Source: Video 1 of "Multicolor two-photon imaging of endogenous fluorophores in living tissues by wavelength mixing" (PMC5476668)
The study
The authors mix two synchronized femtosecond laser beams (760 and 1041 nm, giving an extra equivalent two-photon excitation at 879 nm) to image several natural fluorophores at once, without any added label, in cells, reconstructed human skin, C. elegans and zebrafish embryos.

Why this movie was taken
It applies the method to early development. A live wild-type (TU) zebrafish embryo, in its chorion and embedded in 1% agarose, is imaged from about the 4-cell stage. There is one merged panel and no stain or transgene. Blue (466/40 nm, excited at 760 nm) is the band used for NAD(P)H; green (550/49 nm, two-color excitation) is the band used for FAD; red (650/40 nm, excited at 1041 nm) collects red endogenous fluorescence. Second harmonic signal was also recorded; whether and in what color it is shown here is not stated. One frame every 2 min; printed clock 0 to 196 min. The scale bar length is not given.

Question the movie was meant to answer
How is endogenous fluorescence of each color distributed between the dividing cells and the yolk, and does it change over time?

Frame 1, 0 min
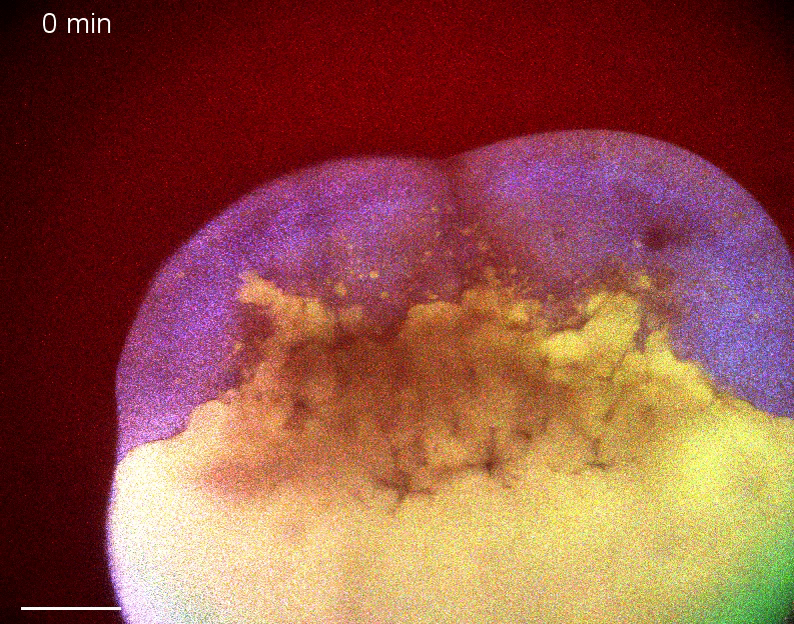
A zebrafish embryo at this age is a few large blastomeres sitting on a single huge yolk cell. In zebrafish, early cleavage is incomplete: furrows cut down from the animal pole but leave the blastomeres open to the yolk cell below, and at the standard temperature the cells divide again roughly every 15 minutes without growing, running on maternal mRNA, proteins and mitochondria. Cytoplasm meanwhile streams out of the yolk into the blastodisc. The experiment asks where native fluorophores lie in this system, and whether their balance shifts as cells multiply.

Now two domed blastomeres are in view, separated by a furrow notch at the animal pole, consistent with the 4-cell stage seen side-on. Their cytoplasm is stronger than the yolk in the NAD(P)H band (by nearly half as displayed), as expected of metabolically active cytoplasm. The yolk is instead much brighter in the FAD and red bands. Its FAD-band signal cannot be read simply as flavin, because yolk proteins and lipids probably contribute. The boundary is ragged, with small yolk-like granules scattered into the blastomere bases. Dark branching clefts within the upper yolk are probably yolk-poor cytoplasmic channels feeding the blastodisc. Red-band signal also fills the surroundings at about two thirds of the cytoplasm's level, so most of the cells' red signal may not come from the cells, and uneven illumination limits comparisons between the two blastomeres.

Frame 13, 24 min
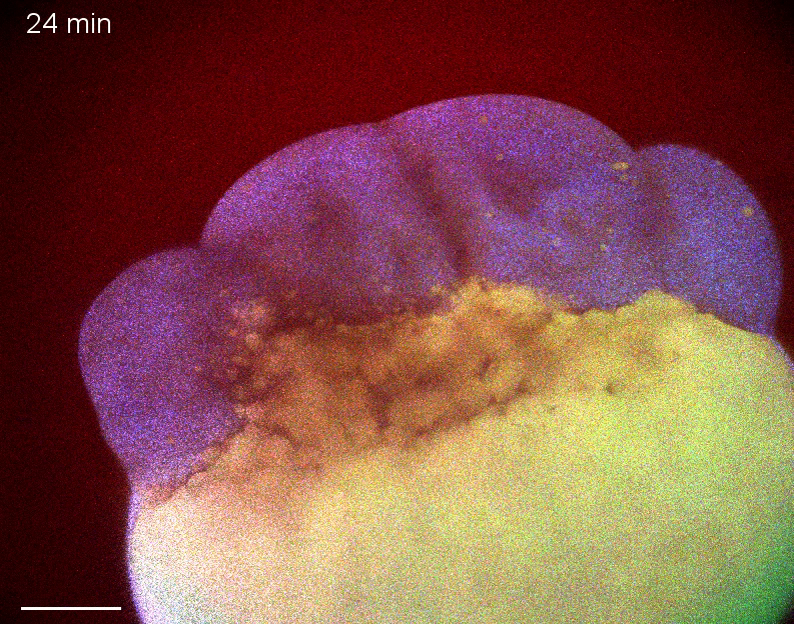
The embryo completes one cleavage in profile: two visible domes become four, matching the 8-cell stage's usual 2 × 4 array, with the other row probably hidden behind. The domes stay smooth through 12 min, then both cleave almost together at about 16 min, and the outer daughters bulge by 24 min. In one blastomere, two NAD(P)H-poor zones lie on either side of the future furrow from 8 to 12 min, probably separating nuclear regions. The near-synchrony fits a shared maternal cell-cycle clock, with actomyosin furrows and cortical tension rounding each daughter. Meanwhile the older central furrow persists as a deep cleft.

The yolk boundary remodels sooner: ragged yolk projections pull back within about 4 min, and narrow dark channels, most distinct at 4–8 min, fade by about 16 min, as the boundary turns lobed again beneath the furrows. This fits episodic cytoplasmic streaming toward the blastodisc, though flow itself is not resolved and the embryo's tilt shifts the optical section.

The yolk stays much brighter than the cytoplasm in the FAD and red bands but not in the NAD(P)H band, so cleavage repartitions cytoplasm without an obvious metabolic shift.

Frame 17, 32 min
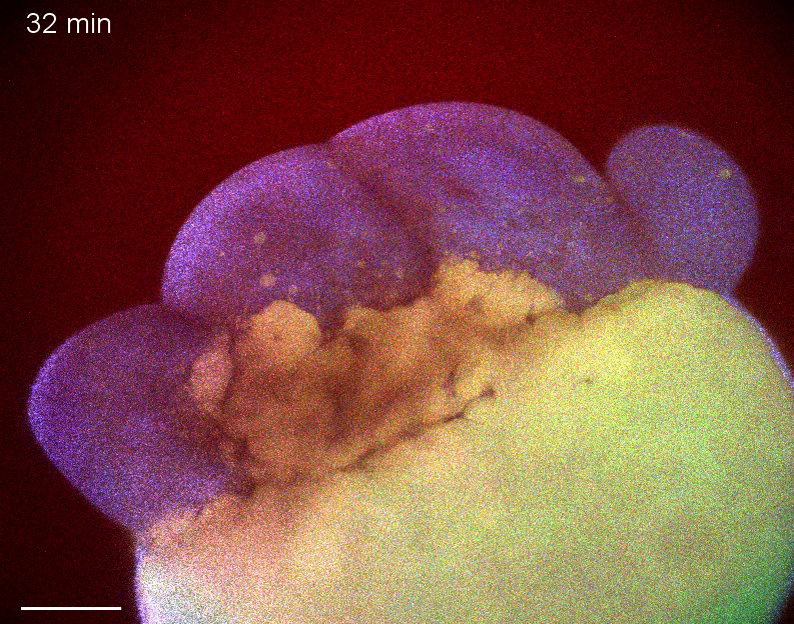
The blastomeres spend this interval rounding up rather than adding visible domes: four remain, but the outer two pull away from their neighbours. One deepens its notch and becomes almost spherical above a narrowed base, while the opposite one juts outward. Actomyosin cortical tension with still-limited cell adhesion could produce this. At the standard 15-minute rhythm another cleavage would be due about now. None is seen, so the clock may be running slower here, or the new planes may cut along the line of sight.

Yolk reorganizes faster. Scattered granules at the base of the jutting blastomere gather within about 4 min into one compact globule, which flattens against the yolk by 32 min; a larger lobe appears beneath the adjacent inner blastomere at 30–32 min. Granules may be fusing or being packed by cytoplasmic flow and actin, although a yolk lobe rising into the optical section would look similar.

These bodies keep the yolk's strong red and FAD-band signal, while the cytoplasm is not visibly altered. The fluorophores are thus being rearranged, with no clear metabolic shift.

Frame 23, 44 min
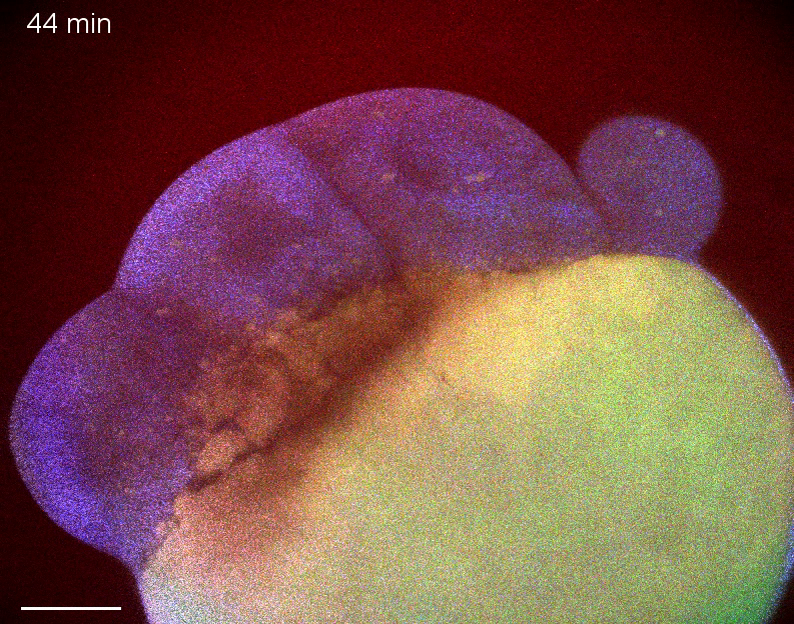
The yolk-blastoderm interface smooths again. The tall yolk lobes beneath the inner blastomeres sink within about 4 min, leaving a nearly even boundary under one of them, while the dark zone in the upper yolk narrows into an oblique band. The compact globule in the jutting blastomere is gone by 36 min, and a new granule cluster gathers lower at that cell's base by 44 min. This repeated rise and retreat suggests episodic cytoplasmic flow and actin contraction, perhaps tied to the cell cycle, although embryo drift could also carry lobes out of section.

Four domes remain. The inner pair now share an almost continuous outer contour, while one outer cell is nearly spherical on a narrow base. Darker, NAD(P)H-band-poor centres become clearer in the inner blastomeres, from about 36 min in one. These are probably nuclear or spindle regions that exclude mitochondria, but nuclei are not resolved. No new furrow is visible 28 min after the last one, so either cleavage is slower than the standard rhythm or its planes are hidden. The cytoplasm-yolk contrast is unchanged.

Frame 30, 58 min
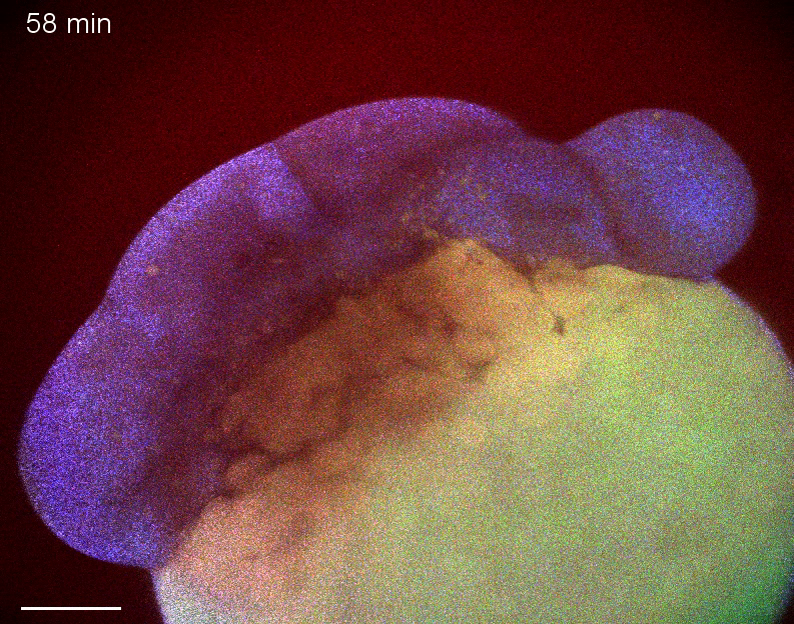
The blastoderm relaxes into a more continuous cap, and one inner blastomere splits into two lobes. From about 48 to 56 min, the rounded outer cell broadens from a near-sphere on a narrow base to a wider dome pressed against its neighbour, while the notch beside the opposite outer cell becomes shallower. Since cleavage-stage cells do not grow, its larger profile probably reflects lower cortical tension and more contact, or tilt bringing more of it into section. In the inner blastomere next to it, a dark arc is traceable by 52–54 min and deepens until, at 58 min, a separate lower lobe stands out beneath the upper contour. This gradual onset could be a new furrow seen obliquely, about 40 min after the last visible one, or a hidden cell coming into view.

The yolk surface first beads into granules (46–48 min), then rises to a peak under that inner blastomere. The oblique dark band gives way to finer clefts, again consistent with episodic streaming. Meanwhile the basal granule cluster rounds into a globule by 52–54 min, then blurs into the yolk.

NAD(P)H-band signal strengthens in the broadening cell, but dimming deeper in the blastoderm suggests changing optical depth rather than metabolism.

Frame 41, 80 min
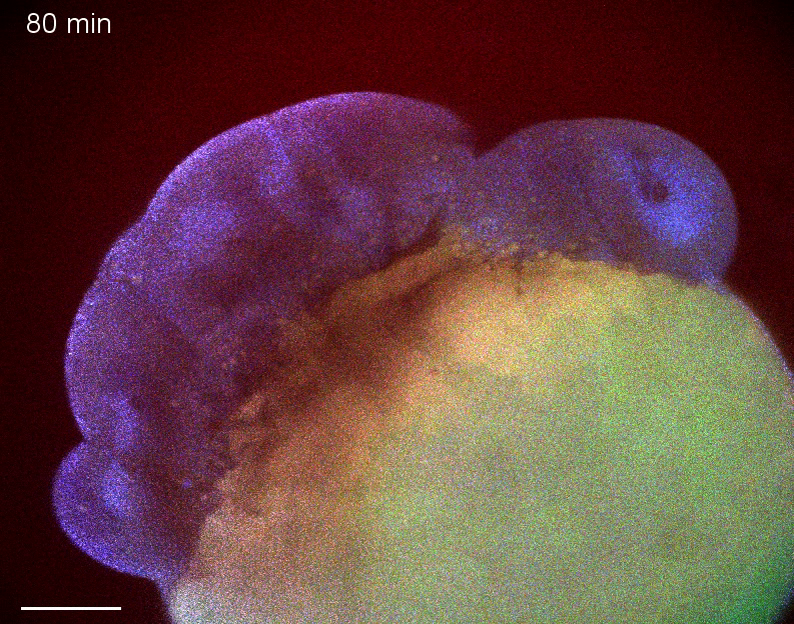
Two blastomeres enter mitosis almost together. In the outer cell opposite the rounded one, a compact pair of bright spots appears faintly at 68 min, peaks at 72 min and is gone by 74 min. By 76 min a furrow indents the cortex across the pair's axis, separating two lobes by 80 min. The pair is probably the two halves of a mitotic spindle seen by second harmonic from aligned microtubules. In zebrafish embryos this signal appears in prometaphase, is dim in the antiparallel midzone and vanishes by telophase, within about 8 min (PMC5533768). The spots brighten equally in all three displayed bands, unlike yolk granules, as a separate signal overlaid on the merge would. The neighbouring inner cell shows a similar pair from 68 min, but it lasts until 78 min, so its mitosis ends about 4 min later.

As the spots vanish, NAD(P)H-rich patches form on both sides of the furrow. In the far outer cell, elongated dark zones appear within an NAD(P)H-rich area by 74 min and give way to a compact round core by 80 min, probably a nucleus. Mitochondria clustering around nuclei or asters could explain this local redistribution. The yolk peak meanwhile flattens. The lobe seen at 58 min blends into the adjacent outer dome, leaving its origin unresolved.

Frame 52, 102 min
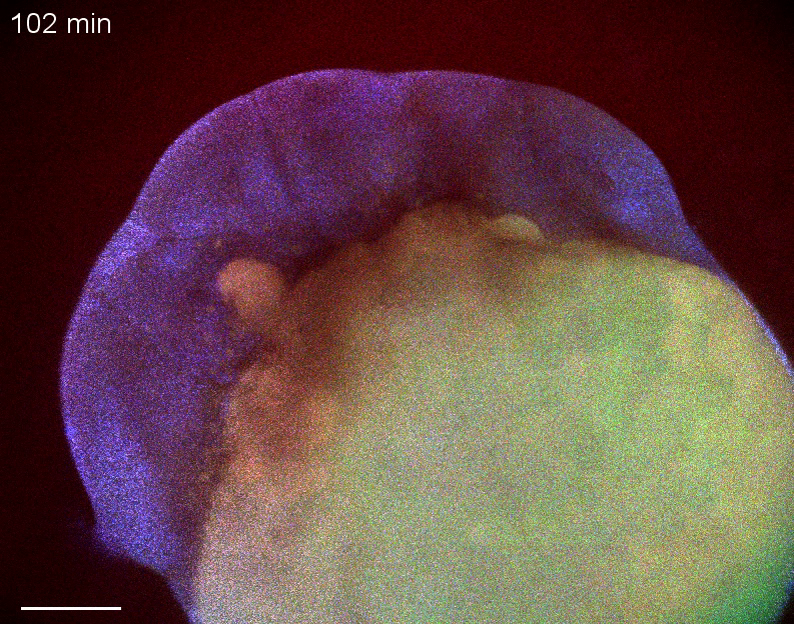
The blastoderm compacts from separate domes into a nearly continuous cap. The deep notch beside the far outer cell closes quickly between 84 and 88 min, probably as cortical tension falls and cell contact grows, although narrow dark boundaries between cells remain. The small daughter from the last division does the opposite: it rounds up on a narrow base by 84 min, shrinks by 98 min and is gone by 102 min. A faint blur where it sat, and the shifting embryo profile, favour its leaving the optical section, though furrow regression or cell loss cannot be excluded.

Its NAD(P)H-rich patch spreads and fades by 92 min, as expected if mitochondria redisperse. In the far outer cell, the round dark core loses its sharp outline at 86–88 min and stretches into a dim slit that fades by about 98 min, while the NAD(P)H-rich zone around it stays bright. Another dark core, probably a nucleus, shows in the large flank cell from about 86 to 94 min. The cells thus do not change together, and optical depth also matters.

Ragged yolk projections retract while a globule rises at 90–92 min and swells on a neck by 98 min. It keeps the red-weighted signal of adjacent upper yolk, suggesting local extrusion by flow or cortical contraction.

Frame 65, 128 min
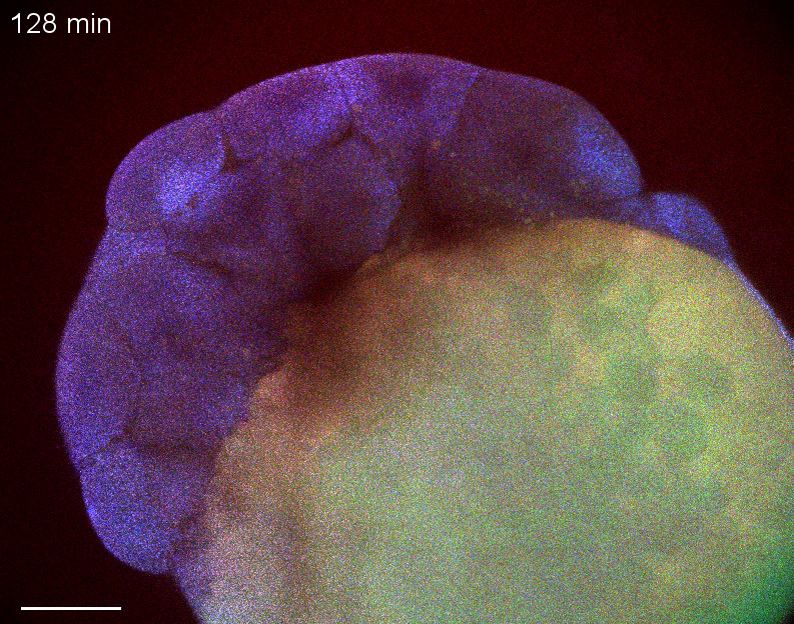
The blastoderm turns from a single arc of large cells into a layered mound. At the margin where the small daughter was lost from view, a cell bulges out between 106 and 110 min, and another dome emerges at the opposite margin by 116 min. A rounded cell also appears beneath the surface cells by 116 min, separated by dark, probably fluid-filled gaps. In zebrafish, buried deep cells first arise around the 64-cell stage, so layering fits, though embryo tilt could also reveal existing cells.

NAD(P)H-rich patches flank several boundaries at 106–116 min, then disperse. Two tiny bright spots, probably a spindle, appear in the upper flank cell at 112–114 min, are strongest at 118 min and vanish by 122 min. That region rounds up by 124 min and gains clefts by 126–128 min, beside a new strong NAD(P)H-rich patch. This recurrence supports mitochondria clustering with each division rather than a lasting metabolic shift. The pair comes about 40 min after the last one seen in this flank; a hidden division may lie between, but the large cells still visible suggest cleavage slower than the standard 15-minute rhythm.

The swollen yolk globule is gone by 106 min, retracted or out of section, and the interface smooths. Rounded FAD-band-rich domains grow clearer within the yolk.

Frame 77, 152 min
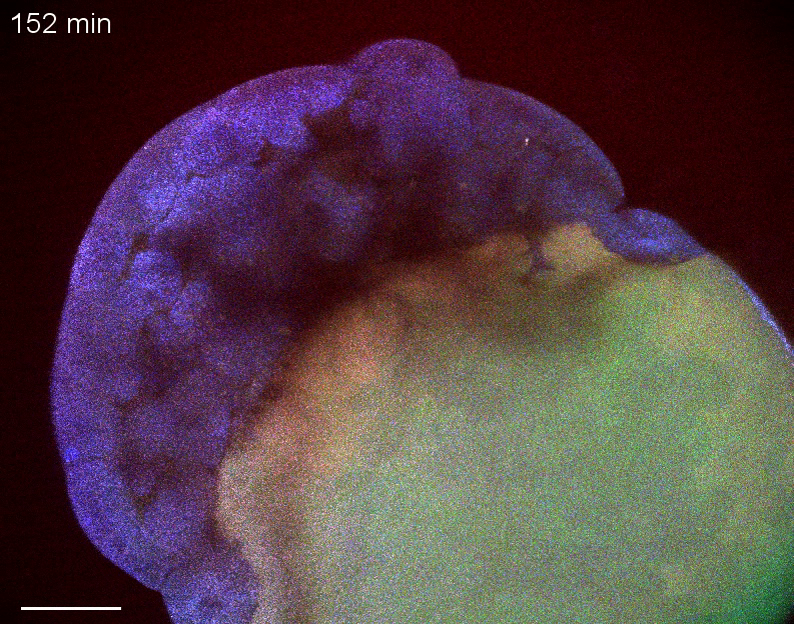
The blastoderm divides into smaller cells and becomes visibly layered. Its scalloped contour smooths by 136–140 min, then by 148–152 min a continuous outer layer overlies smaller, rounded inner cells separated by widening dark gaps, probably interstitial fluid. In zebrafish, these outer cells are precursors of the enveloping layer, but their fate cannot be read here.

Mitosis probably drives the subdivision. In a surface cell at the animal pole, a bright body appears inside the dark core at 136 min, peaks at 138 min and is gone by 148 min, just as that cell swells into a dome: a nucleus replaced by a spindle, then cortical rounding. In the lower flank cell, faint paired spots at 138–140 min become a sharper streak at 142–144 min and vanish by 146 min, before clefts partition that region by 150–152 min. Spindle second harmonic fits both. A thinner streak near the far margin, seen from 132 to 140 min and again from 150 min, is less clear; it may lie in a cell boundary.

Yolk granules bead beneath the far margin from 136 min, then give way to larger lobes split by a narrow cleft, while the FAD-band-rich yolk domains fade from view. NAD(P)H-band patchiness follows cell arrangement and depth rather than clear metabolic change.

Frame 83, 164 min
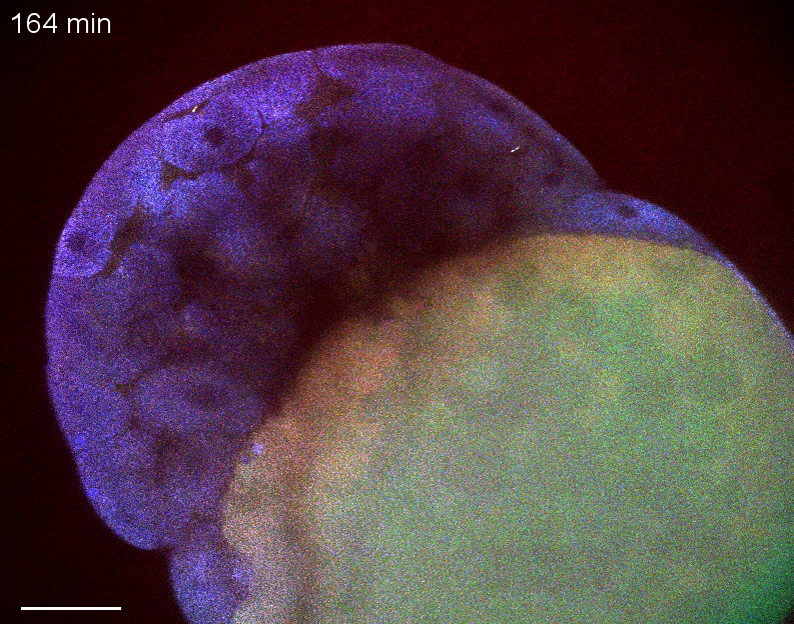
Many blastomeres now appear to be in interphase, with the clearest nuclei so far. Compact NAD(P)H-band-poor cores, probably nuclei that exclude mitochondria, appear at about 160 min in an outer flank cell, and by 162 min in a rounded cell just under the surface and in the far marginal cell. A deeper lower-flank cell keeps its core from about 154 min. The marginal cell below it shows one until about 162 min and loses it by 164 min, so some cells seem out of step, although optical depth affects visibility. Cell outlines sharpen around widening dark gaps, consistent with interstitial fluid collecting between completed cells.

The upper dome flattens by 156 min without a resolved furrow, and the far marginal notch becomes shallower. A thin bright streak emerges at 160–164 min beside a cleft above the rounded cell, and another lies along a cell boundary toward the far margin at 154–156 and 162–164 min. Next to interphase-looking cells, these fit late cytokinetic bridges better than metaphase spindles.

Yolk lobes beneath the far margin merge into a smooth boundary by 158–160 min, as FAD-band-rich domains return to view. The NAD(P)H-band pattern in the cytoplasm is set largely by nuclei and gaps.

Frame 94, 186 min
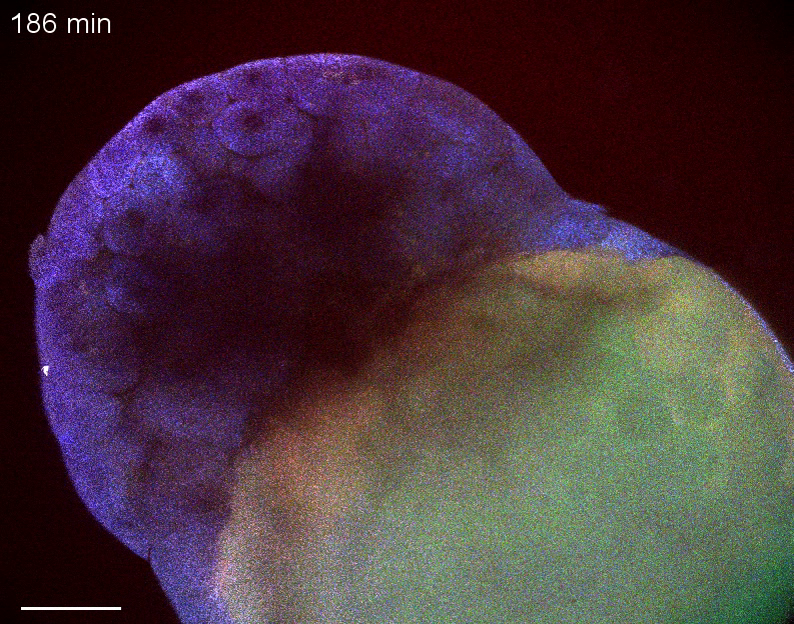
A round of mitosis runs through the blastoderm, and one cell now shows the sequence clearly. The rounded cell just beneath the surface still has its dark nuclear core at 166 min. By 168 min a bright paired structure lies in its place, and at 170–172 min two patches flank a dark slit, the antiparallel midzone if this is spindle second harmonic (PMC5533768). They fade by 176 min, smaller cells partition the area by 178 min, and new dark cores appear among them at 182–186 min, probably reformed nuclei. The area thus lacks a visible nucleus for about 15 minutes, although exact daughters cannot be traced; the full cycle must be longer. Faint spots in the outer flank cell at 168 min, a bright pair in the lower marginal cell at 170–174 min, small spots near the far margin at 172–176 min and faint ones at the animal pole from about 180 min show staggered mitoses. A thin streak near the far margin lasts until 176 min without becoming a pair, so not every bright body is a spindle.

A small cell bulges from the flank by 178 min and shrinks to a low bleb by 186 min, perhaps through transient cortical rounding. Intercellular gaps shrink, the marginal notches become shallower and a dark cleft forms in the upper yolk. The expanding dark interior probably reflects optical depth, so no metabolic shift is evident.

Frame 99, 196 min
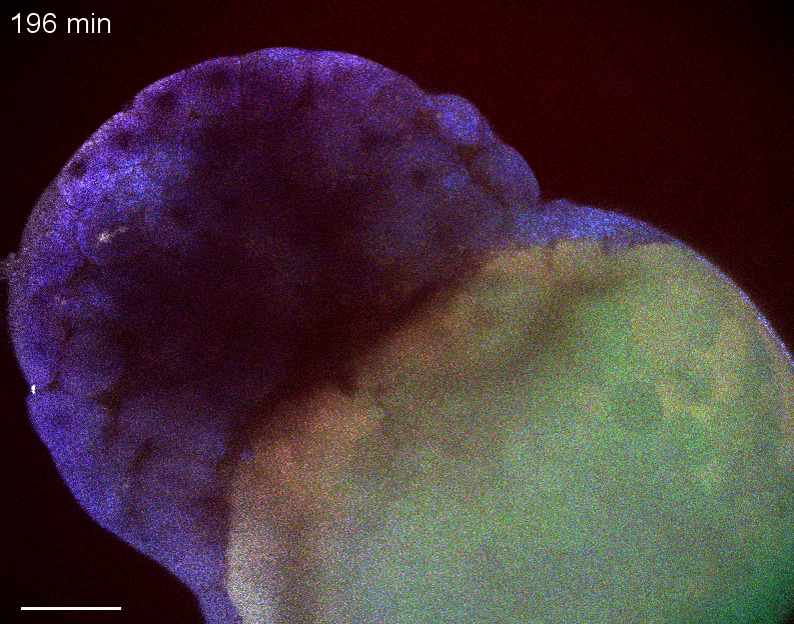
Mitosis enters another staggered round, and one inner flank cell shows how fast entry is. Its dark, NAD(P)H-band-poor nuclear core is visible through 194 min, then a bright two-part streak occupies the same place at 196 min. Nuclear envelope breakdown and spindle assembly within about 2 minutes would explain this, again with second harmonic from aligned microtubules. Neighbours beneath the surface keep their dark cores, so the blastoderm is not dividing in unison. At the animal pole, faint paired spots persist to 190 min; the surface there domes by 192 min and a cleft appears nearby by 194 min, consistent with division.

Cells at the far margin separate quickly: clefts appear by 190–192 min, and two rounded lobes stand out by 196 min, probably through cortical rounding or division. Flank gaps also widen, and rounded domains in the yolk sharpen.

Through this last frame, NAD(P)H-band-rich cytoplasm stays distinct from the mixed, FAD-band-bright yolk. Division redistributes these signals locally, without a demonstrable lasting metabolic shift.

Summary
The embryo divides a fixed maternal cytoplasm into smaller cells on top of a yolk cell. At 0 min two blastomeres are in view; a near-synchronous cleavage at about 16 min makes four domes, and by 44 min one is nearly spherical on a narrow base. The yolk boundary repeatedly projects and retracts, probably through cytoplasmic streaming and cortical contraction, although tilt shifts the section. Single domes then press into a nearly continuous cap by 102 min. By 152 min an outer layer covers small rounded cells separated by dark gaps, probably interstitial fluid. Bright structures, probably spindles, appear at 68–78, 112–120, 136–146 and 168–176 min and usually precede furrowing or subdivision; at 136, 168 and 196 min they replace a dark nucleus. At 196 min neighbours of the dividing cell keep dark, probably interphase nuclei. The blastoderm ends as a tall mound of many small cells, narrowed at its margin.

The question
The movie answers the distribution clearly and the change over time only partly. The FAD and red bands are concentrated in the yolk, where FAD-band signal need not be flavin. The NAD(P)H band is not: at 0 min it is stronger in the cytoplasm, and later the superficial cytoplasm and yolk are similar, so cells stand out because they lack the other two signals. Red-band signal is strongest relative to the others in yolk near the blastoderm.

Over time, the yolk's red signal falls by nearly half and its FAD-band signal by about a quarter, while its NAD(P)H-band signal hardly changes, so the yolk becomes slightly FAD-band-weighted only after about 100 min. The cytoplasm seems to lose red signal, but the surroundings lose as much: the cytoplasm's excess over its surroundings stays nearly level. Most of this change is therefore background fading, and red background also fades in the study's second embryo movie. NAD(P)H-band patches change locally around divisions, but no lasting metabolic shift is demonstrated.

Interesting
1. Label-free spindles: the paired structures appear where a nucleus was (168–172 and 196 min) and precede division. They brighten almost equally in all three displayed bands where unsaturated, unlike yolk granules, as a separate overlaid signal would, and zebrafish spindles give second harmonic with a dim midzone (PMC5533768). I am fairly confident of this reading, except for thin streaks in cell boundaries. Displaying that channel alone, adding a microtubule reporter, or brief nocodazole would test it.

2. Slow, staggered cleavage: spindle-like structures recur in clusters about 25–45 min apart, and neighbours are out of step. In the study's other embryo, nuclei elongate about every 15 min. Hidden divisions could shorten the true interval here. Cool temperature, known to slow zebrafish development (PMC5533768), or light damage could lengthen it; confidence is moderate on slowness, low on cause. Compare unimaged siblings and several laser doses at controlled temperature, using a histone reporter.

3. Transient yolk globules: one rose at 90–92 min, swelled on a neck by 98 min, and was absent at 106 min. It could be yolk extruded and withdrawn by cortical contraction; confidence is low, since it may have left the section. Fast volumetric imaging with an actin reporter and myosin inhibition would distinguish these.

